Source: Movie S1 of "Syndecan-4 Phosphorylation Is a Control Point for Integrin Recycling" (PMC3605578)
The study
The authors take mouse embryonic fibroblasts lacking syndecan-4, put back normal or mutant versions by retrovirus, and test how tyrosine 180 in the receptor's cytoplasmic domain, a predicted Src-family kinase site, bears on cell adhesion and migration.

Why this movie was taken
It compares migration of three cell lines in a scratch wound assay. Panels, labelled in the frames, left to right: Syn4WT (normal syndecan-4), Syn4Y180E (glutamate at 180, meant to mimic phosphorylation) and Syn4Y180L (leucine at 180, cannot be phosphorylated there). Cells were grown on fibronectin-coated plates for 20 h, then the layer was scratched with a pipette tip. Bright-field time-lapse, 5× objective with 1.5× magnification; no fluorescent marker, so grey levels carry no molecular information. The caption gives 16 h in total; the Methods give one image every 7.5 min over 15 h 20 min, which does not match the 192 frames, so the interval per frame is uncertain. No clock or scale bar.

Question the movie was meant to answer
Does changing tyrosine 180 of syndecan-4 alter how fibroblasts migrate into a scratch wound, and if so how?

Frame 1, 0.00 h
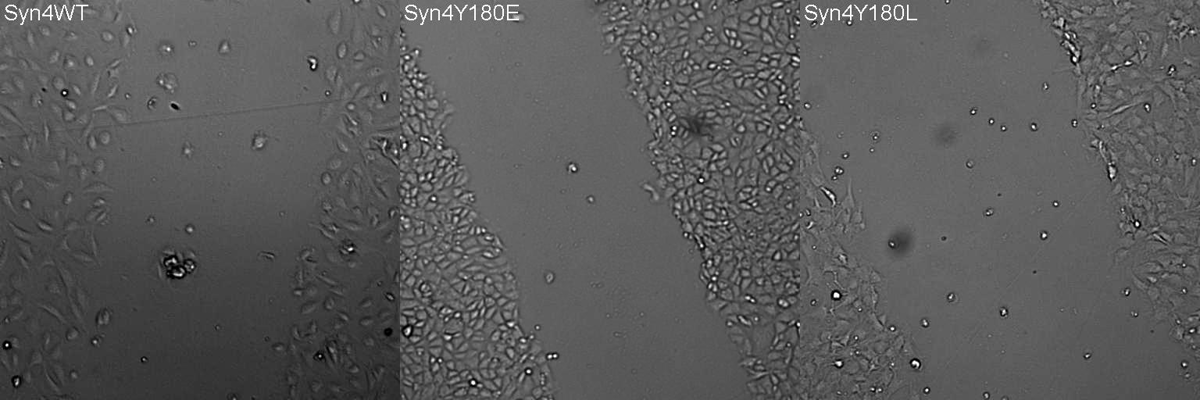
These fibroblasts hold and read fibronectin through two receptor types: integrins bind its cell-binding domain, while syndecan-4's heparan sulfate chains bind its heparin-binding domain. In other work on fibroblasts, syndecan-4 signals through PKCα to local Rac1 activity, helping a cell keep one protruding front while adhesions form there and release at the rear. The scratch gives cells a free edge to move into. With tyrosine 180 normal, mimicking phosphorylation or unable to be phosphorylated, the assay asks whether that site tunes adhesion turnover, speed or persistence of direction.

All three wounds are open, and the lines already differ. WT cells are spread, many of them spindle-shaped, and loosely packed with gaps; near the edge their long axes point in various directions, so no shared polarity toward the wound is evident yet. Y180E cells are compact, high-contrast and tightly packed, which suggests weaker spreading, crowding or both. Y180L cells look flatter and more spread, and a few at the margin are drawn out. Rounded cells and a refractile clump in the gaps are probably scratch debris. Density and gap width differ between lines, the Y180L gap looking widest, so closure alone will not measure motility; paths of individual cells will matter more.

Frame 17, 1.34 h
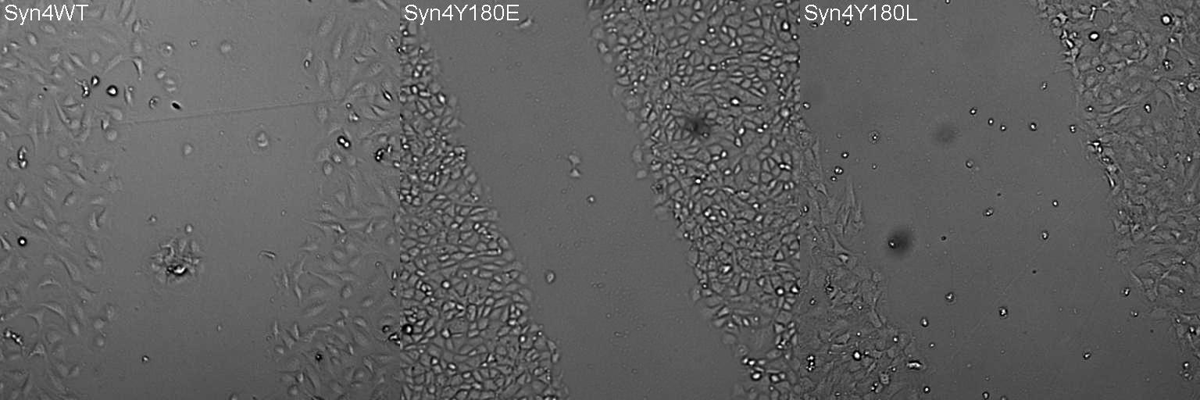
The lines already respond at different speeds. WT and Y180L are in the early phase of the wound response, when cells re-adhere, spread and polarise more than they travel, so their margins have barely moved. The WT clump I called probable debris is at least partly living cells: it loosens and flattens outward onto the substrate, as expected when detached fibroblasts engage matrix through integrins and syndecan-4. WT margin cells change shape and shift individually, a few edging into the gap, still without a common orientation.

Y180E cells show no such lag. The packed sheet moves inward from both sides as a fairly continuous front led by flatter margin cells, and the gap has already lost roughly a tenth of its area. Crowding could contribute, so this is not yet evidence of faster motility in each cell. Y180L margins hardly advance, although some bright, rounded edge cells flatten.

Several WT cells round up and then appear as doublets, one beside the clump and others in the sheet, probably mitoses; division will therefore add cells independently of migration.

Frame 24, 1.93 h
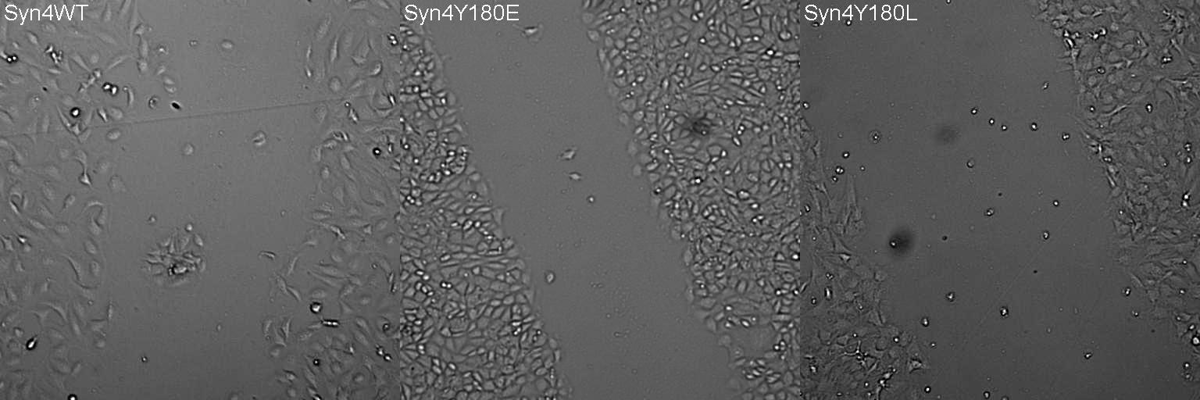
WT and Y180L are still dominated by spreading and local rearrangement, while the Y180E sheet keeps travelling at the pace it set from the start. Its margin cells push thin, flattened fronts onto the bare fibronectin while the compact cells behind stay in contact. In this half hour each edge gains only part of a cell width, unevenly, so the advance looks led by the front row, although pressure from crowding behind is not excluded. Two Y180E cells isolated in the gap, which lay together as a bright doublet at the start, are already angular and touching, then draw apart. They are probably sister cells, or two cells separating by contact repulsion, and they show that these cells can protrude and move without the sheet. Just behind that margin, one cell rounds, becomes two-lobed and flattens again, probably a division.

The WT clump keeps resolving into separate, spreading cells, and WT margin cells shift without a shared heading. Y180L edges barely advance, but rounded margin cells keep flattening into angular shapes, so weak advance there does not mean failure to spread. Most round bodies in its gap stay round and fixed, consistent with debris or dead cells.

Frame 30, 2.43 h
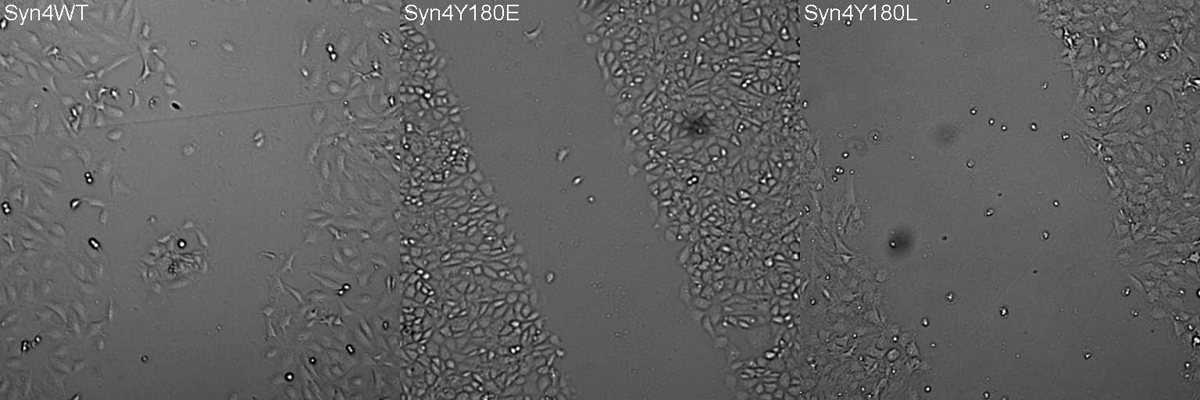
The WT culture is cycling as well as responding to the wound. Several more cells in both WT sheets pull in, turn round and refractile, and a number end as paired bodies, as expected when fibroblasts loosen matrix adhesions for mitosis and then divide. A two-lobed WT body isolated in the gap draws in slightly but never rounds, so it is more likely two cells lying together than a division. The WT clump keeps spreading at its rim while one cell in it becomes bright and round, which could be mitosis or partial detachment. WT margin cells extend thin, flat fronts, but the gap narrows only a little.

The Y180E front holds together and keeps its slow, steady gain of a fraction of a cell width in half an hour. Its two isolated cells now behave differently: the one nearer the right sheet contracts into a compact, bright body, so its protrusions were not sustained, while its neighbour stays broad and angular.

Y180L margins remain spread and nearly stationary. The round bodies in its gap do not move or flatten, strengthening the view that most are debris or dead cells.

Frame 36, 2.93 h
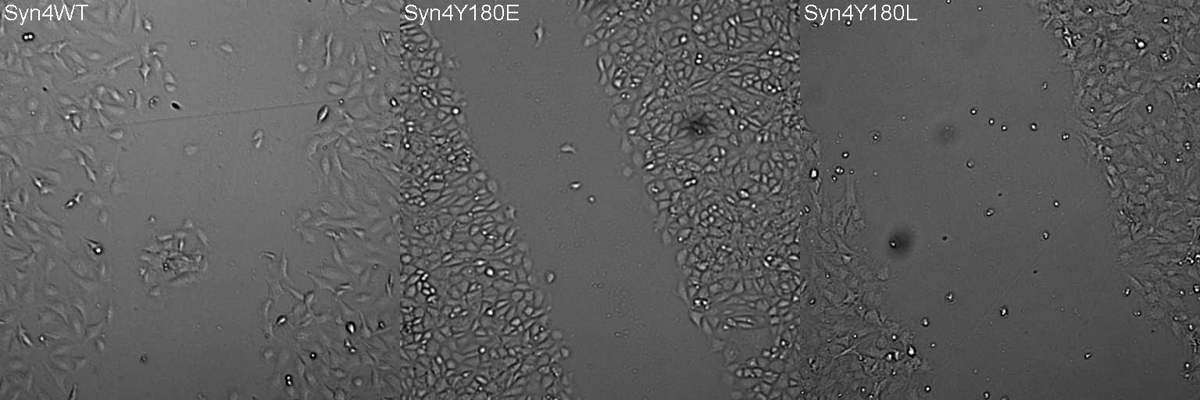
In WT and Y180L, the fibroblasts are still adjusting adhesion and dividing more than they are travelling; only the Y180E gap keeps narrowing steadily. In WT, the bright cell in the clump becomes two-lobed and then flattens, so mitosis now fits better than the partial detachment I left open. Several paired WT cells in the sheets also flatten and elongate, as expected when daughters rebuild matrix adhesions. Another rounds near the far edge of the left sheet and soon appears as a doublet, so division continues.

One isolated Y180E cell stays spread, changing from a broad to a wider, flatter outline, while its neighbour remains compact and bright. Spreading therefore differs between two probable sisters on the same matrix, so a single cell's state says little about the mutation. The Y180E front remains continuous and gains a fraction of a cell width on each side.

Y180L margin cells stay spread and nearly fixed. A few cells within the left sheet become bright and round, probably entering mitosis, which would mean weak advance there does not reflect a generally inactive culture.

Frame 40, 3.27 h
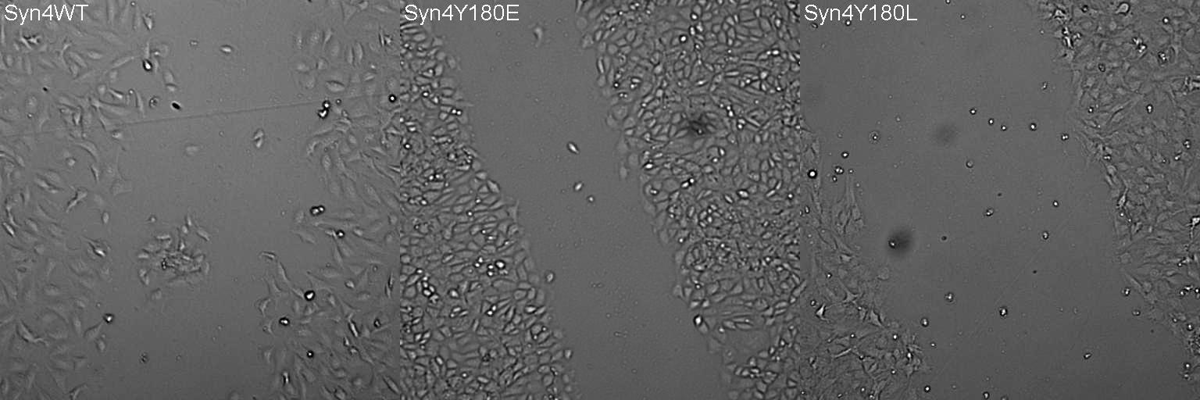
The WT margin is again changing mainly by dividing and re-adhering. A bright, spindle-shaped cell at the edge of the right sheet shortens, rounds and becomes a doublet by the end, the order expected when a fibroblast releases most of its matrix adhesions, divides and leaves two daughters to re-spread. Lower down, another spindle cell rounds and stays single, so it may be entering mitosis. Between them a granular, irregular body appears within one frame and then looks bright and two-lobed. That is fast for rounding plus division, so a loose cluster settling there is more likely.

The broad, isolated Y180E cell now contracts into a compact, bright body for the first time, without covering much ground. It can build a front but does not hold it, though one cell cannot tie that to tyrosine 180. Several bright paired bodies in the left Y180E sheet suggest division there too.

Over these 20 minutes each Y180E front gains only a few tenths of a cell width, but the steady creep has by now removed about 30% of its gap, and cells a few rows behind the edge already lie along the direction of closure. The Y180L margins hardly move, and the WT gap stays open.

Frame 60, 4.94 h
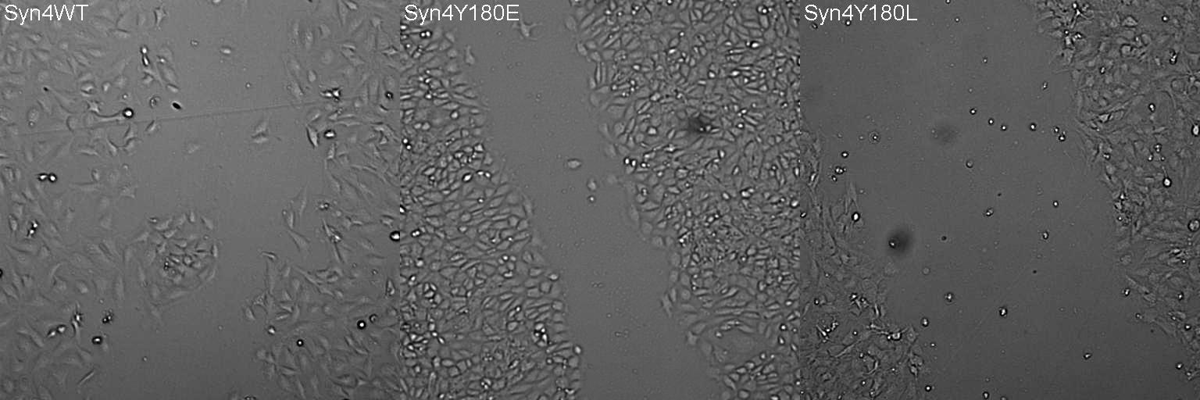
The Y180E sheet keeps its steady pace rather than starting to move now. Each edge gains nearly one more cell width and the gap is a little over half its starting area; cells several rows back, especially in the right sheet's lower part, lie stretched toward the gap. Crowding alone would more likely compress them, so traction by front cells passed back through cell contacts becomes a better explanation, although pressure from behind may add to it. One margin cell narrows, turns angular and edges ahead, while its neighbours keep the front continuous. Two other edge cells round up and split, and in the earlier case quickly re-flatten, so division also feeds this margin.

The isolated Y180E cell re-spreads and partly contracts again, shifting about a cell diameter along the wound, so it does travel in short bouts. Its compact neighbour also re-spreads, turns angular and moves toward the right sheet; the round body that stays fixed beside it is separate and inert.

WT margins advance raggedly as individual cells, and the clump spreads until its rim reaches the left sheet, narrowing the gap from within. Y180L edges hardly move, except that flat cells have crept ahead at the lower left, despite bright paired bodies that probably mark divisions in the left sheet.

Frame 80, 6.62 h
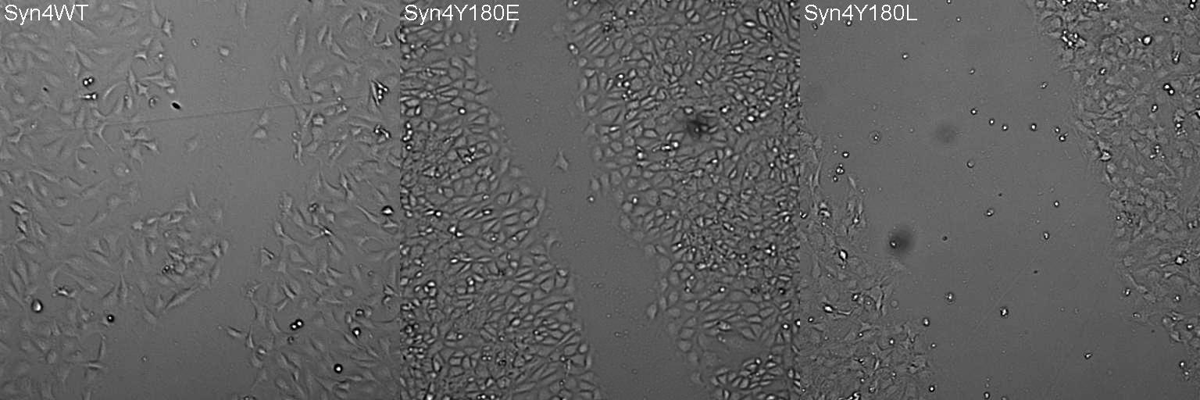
Y180E cells continue to migrate as a cohesive sheet: both margins move inward by roughly one cell width, and more at the leading bulge of the left sheet. Cells in several rows behind that bulge stay elongated toward the gap while keeping their neighbours, which further supports traction passed between cells rather than crowding alone. In a notch of the left margin, one cell pushes out a pointed protrusion and broadens into an angular shape, probably by local Rac1-driven actin assembly.

The isolated Y180E cell now drifts about a cell diameter toward the left sheet, ending star-shaped, so its protrusions can again yield net travel. Its smaller neighbour stays spread and is met by cells of the right sheet, joining that front; only the bright round body beside it stays inert.

WT cells from the clump disperse, largely bridging to the left sheet, while other edges remain ragged. Y180L margins hardly advance even as rounded and paired cells, probably dividing, come and go. Adhesions that release poorly, or front adhesions too short-lived to support traction, could explain this, but neither is visible here.

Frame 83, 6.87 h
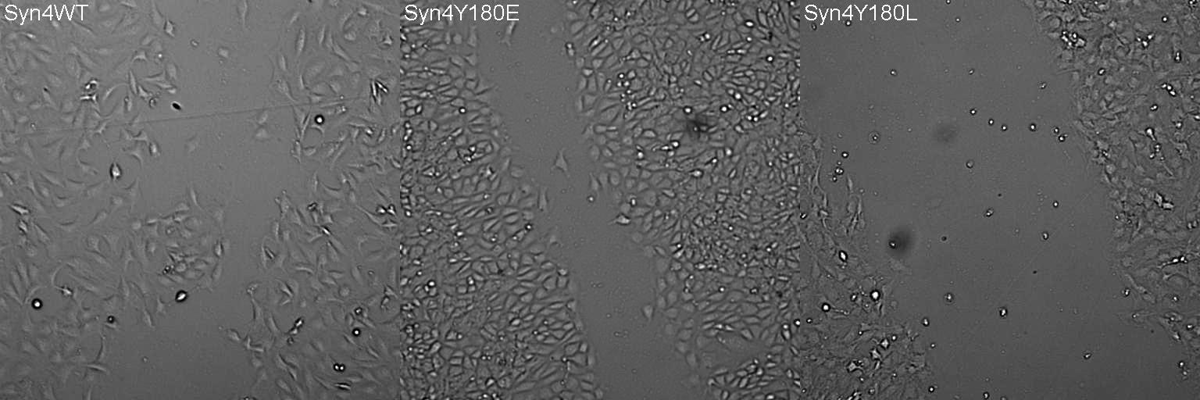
Over this short interval the cells mainly cycle between attached and rounded states; the fronts hardly travel. WT shows several stages of division at once. A spindle-shaped cell at the clump's lower rim shortens and becomes round, and cells near both sheet edges round too, as expected when actomyosin tension rises and matrix adhesions loosen on entry to mitosis. Two already round cells in the right sheet become doublets, one of which is already flattening, and an earlier pair there elongates. WT fibroblasts can therefore release and rebuild adhesions quickly.

In Y180L, one compact, bright cell in the right sheet draws out into a linked, two-lobed form, so division is likely. Two nearby cells and several in the lower left sheet contract into bright, angular shapes. These could be entering mitosis or retracting without dividing; either way, Y180L cells change shape while their margins stay put.

Y180E stays cohesive with little gain. Its isolated star-shaped cell pauses, so its recent drift was intermittent, and one right-margin cell contracts.

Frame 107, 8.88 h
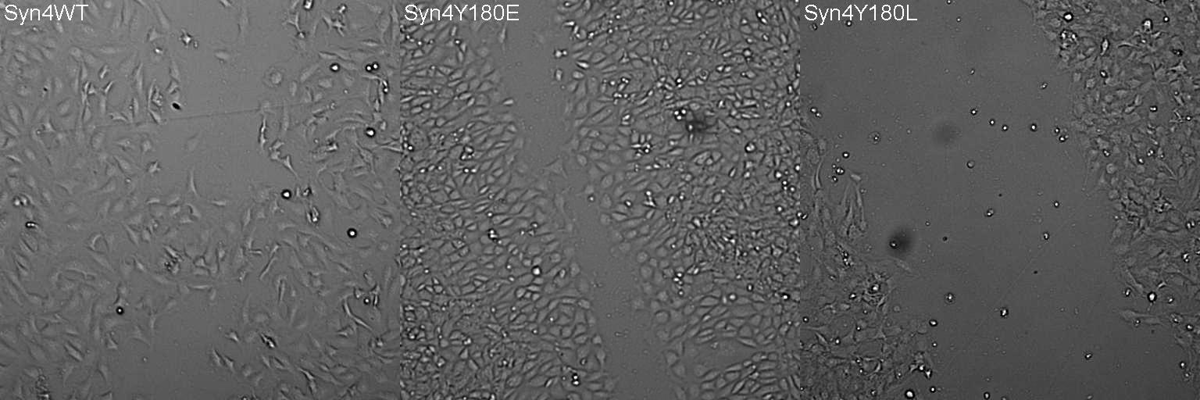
The wounds are now closing in different ways. Y180E cells still advance as a cohesive sheet: both margins gain roughly another cell width, and the formerly isolated cell, now broadly spread between them, lies in the tightest stretch where the sheets nearly touch. Cells behind the left front stay stretched toward the gap, again consistent with traction passed between neighbours. WT cells instead scatter individually. Cells from the clump spread apart and, with right-margin cells moving in, form a loose bridge across the middle of the wound, while stretches above and below it stay open.

In the lower left Y180L sheet, most of the bright angular cells I left unresolved round up by about 7.2 h and split within the next half hour, so they were entering mitosis rather than simply retracting. Several daughters pass through irregular, many-lobed clusters before flattening; blebbing during re-spreading would fit, though one cluster stays ragged and a dying cell is possible there. A flat cell ahead of that margin stays spread but barely moves, so attachment and spreading are not what it lacks; weak protrusion, slow adhesion release or unstable front adhesions would fit.

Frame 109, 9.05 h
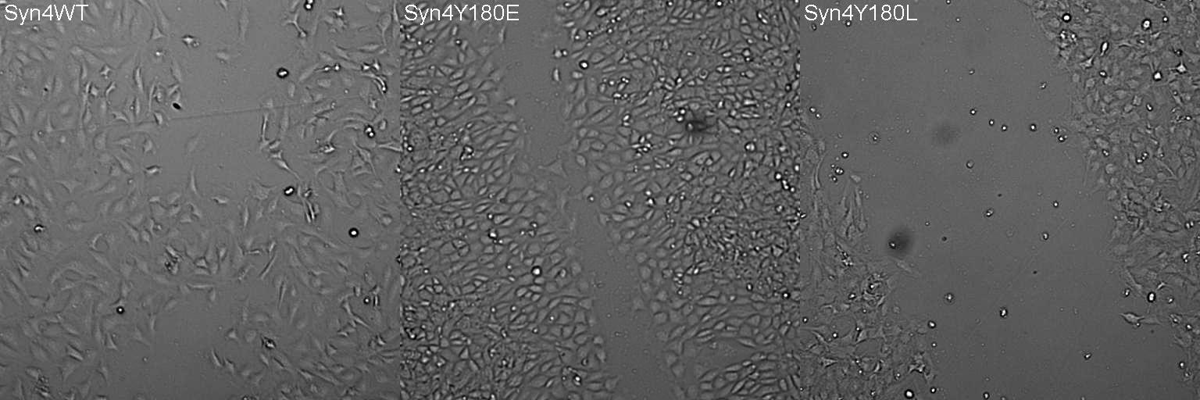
Over these ten minutes the cells mostly change adhesion state, with no clear advance of any front. In Y180L, a drawn-out cell at the lower right margin, which had been spread toward the wound, narrows, brightens and pulls its tip back slightly, while its trailing neighbour stays flat. Actomyosin contraction after a failed protrusion would explain this, and so would early mitotic rounding; whether it rounds fully will decide. Either way, its front loses ground, so its adhesions there are not permanently locked.

WT cells near the right wound edge run through division quickly. One broad, flat cell gives way to a round, refractile one that soon turns oval, probably by releasing its adhesions for mitosis, though a floating cell settling there is possible. A neighbour already round splits into a doublet whose daughters begin to draw apart and elongate.

The Y180E sheets hold their narrow separation, with one cell near the right margin rounding up, perhaps for division.

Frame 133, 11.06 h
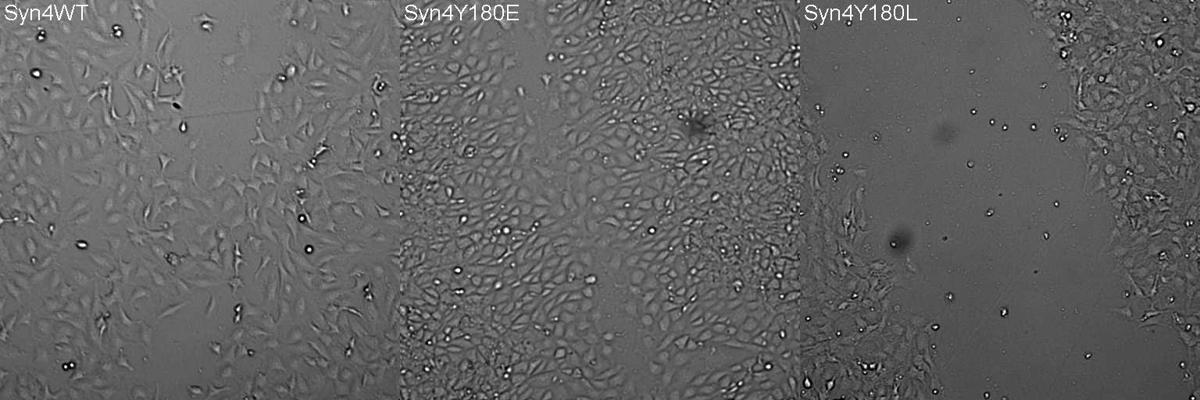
The Y180E sheets now meet. Contact begins at the narrowest, middle stretch around 9.7–10.4 h and extends by the end, leaving open pockets above and below. Cells stay side by side at the junction rather than visibly pulling back, probably as cell contacts form and protrusion is suppressed there. Many cells behind still lie stretched along the direction of closure, supporting cohesive migration; several bright round and paired bodies suggest division adds cells too. It closed first because it began with the narrowest gap and because its fronts kept a near-constant pace of about half a cell width per hour.

WT cells keep infilling singly in varied directions, thickening the central bridge while the upper gap remains open.

In Y180L, a flat cell ahead of the left margin slowly swings its long axis but advances less than a cell length, so it can repolarise without sustained travel. Deeper in that sheet, a cell brightens, becomes two-lobed and flattens within about an hour, favouring division. The brightened lower-right margin cell settles its own question: it rounds, splits by about 9.6 h and its two daughters are flat again by about 10.4 h, so it was entering mitosis, and a round cell just behind it divides too. Y180L adhesions are therefore remodelled, while its wound stays wide open.

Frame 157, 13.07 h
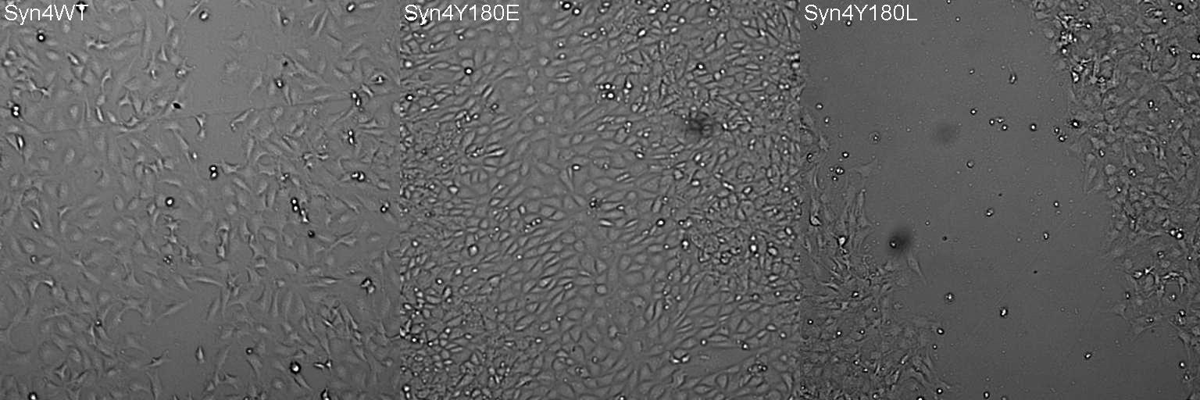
Having met, the Y180E sheets now knit into one layer. The open pockets above and below the first contact fill, and cells at the seam lie flatter and broader than the packed cells further back. They probably spread into the last free matrix while cohesion holds, so the wound loses its free edges. Cells on either side remain stretched along the former direction of closure, so the alignment outlasts first contact.

WT cells keep infilling singly and in mixed directions, extending the central bridge upward and shortening the remaining upper gap. Several bright doublets appear mid-layer around 11.7 h and most no longer stand out by 12.1 h, probably daughters re-spreading, so proliferation adds to closure.

In Y180L, the flat cell ahead of the left margin lengthens and extends a tapered tip into the wound while its body moves little, and a second flat cell above it draws out toward the wound. Cells just behind round and split, so the margin is also dividing. The lower left edge has now crept about two cell widths from its starting line, the largest Y180L gain, but most of both margins have moved far less and remain far apart. These cells polarise and protrude, so limited rear release, weak traction or fronts that do not hold are possible causes.

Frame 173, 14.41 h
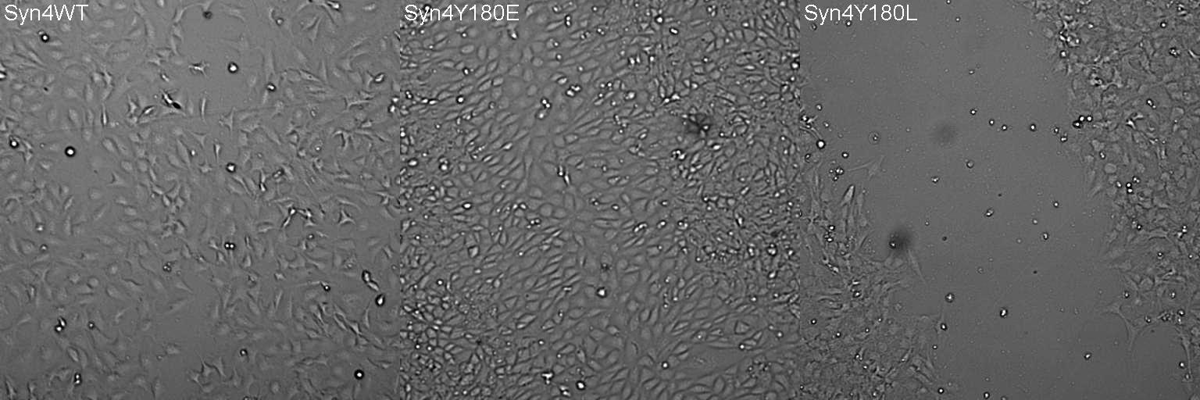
Y180L cells remain able to polarise but convert little of it into travel. At the upper left margin, one flat cell keeps a broad front toward the wound and inches it forward, by less than a cell width, while a long, thin tail stretches out behind, still anchored near its neighbours. That is the shape expected when protrusion and traction outrun rear release. It shows that this cell can protrude, but one tail does not show that adhesions generally disassemble too slowly, and adhesions themselves are invisible here. The tapered cell lower down lengthens a little early on, then holds its tip with its body almost fixed. A margin cell near the first narrows and brightens at the end, either contracting or entering mitosis. A star-shaped cell also extends processes from the opposite margin, but the wound stays wide.

The Y180E layer stays closed, with broad seam cells and stretched cells either side; scattered round and paired bodies suggest continuing division. WT cells keep shuffling individually, several rounding or pairing, and the upper gap and a patch low in the wound remain thinly populated.

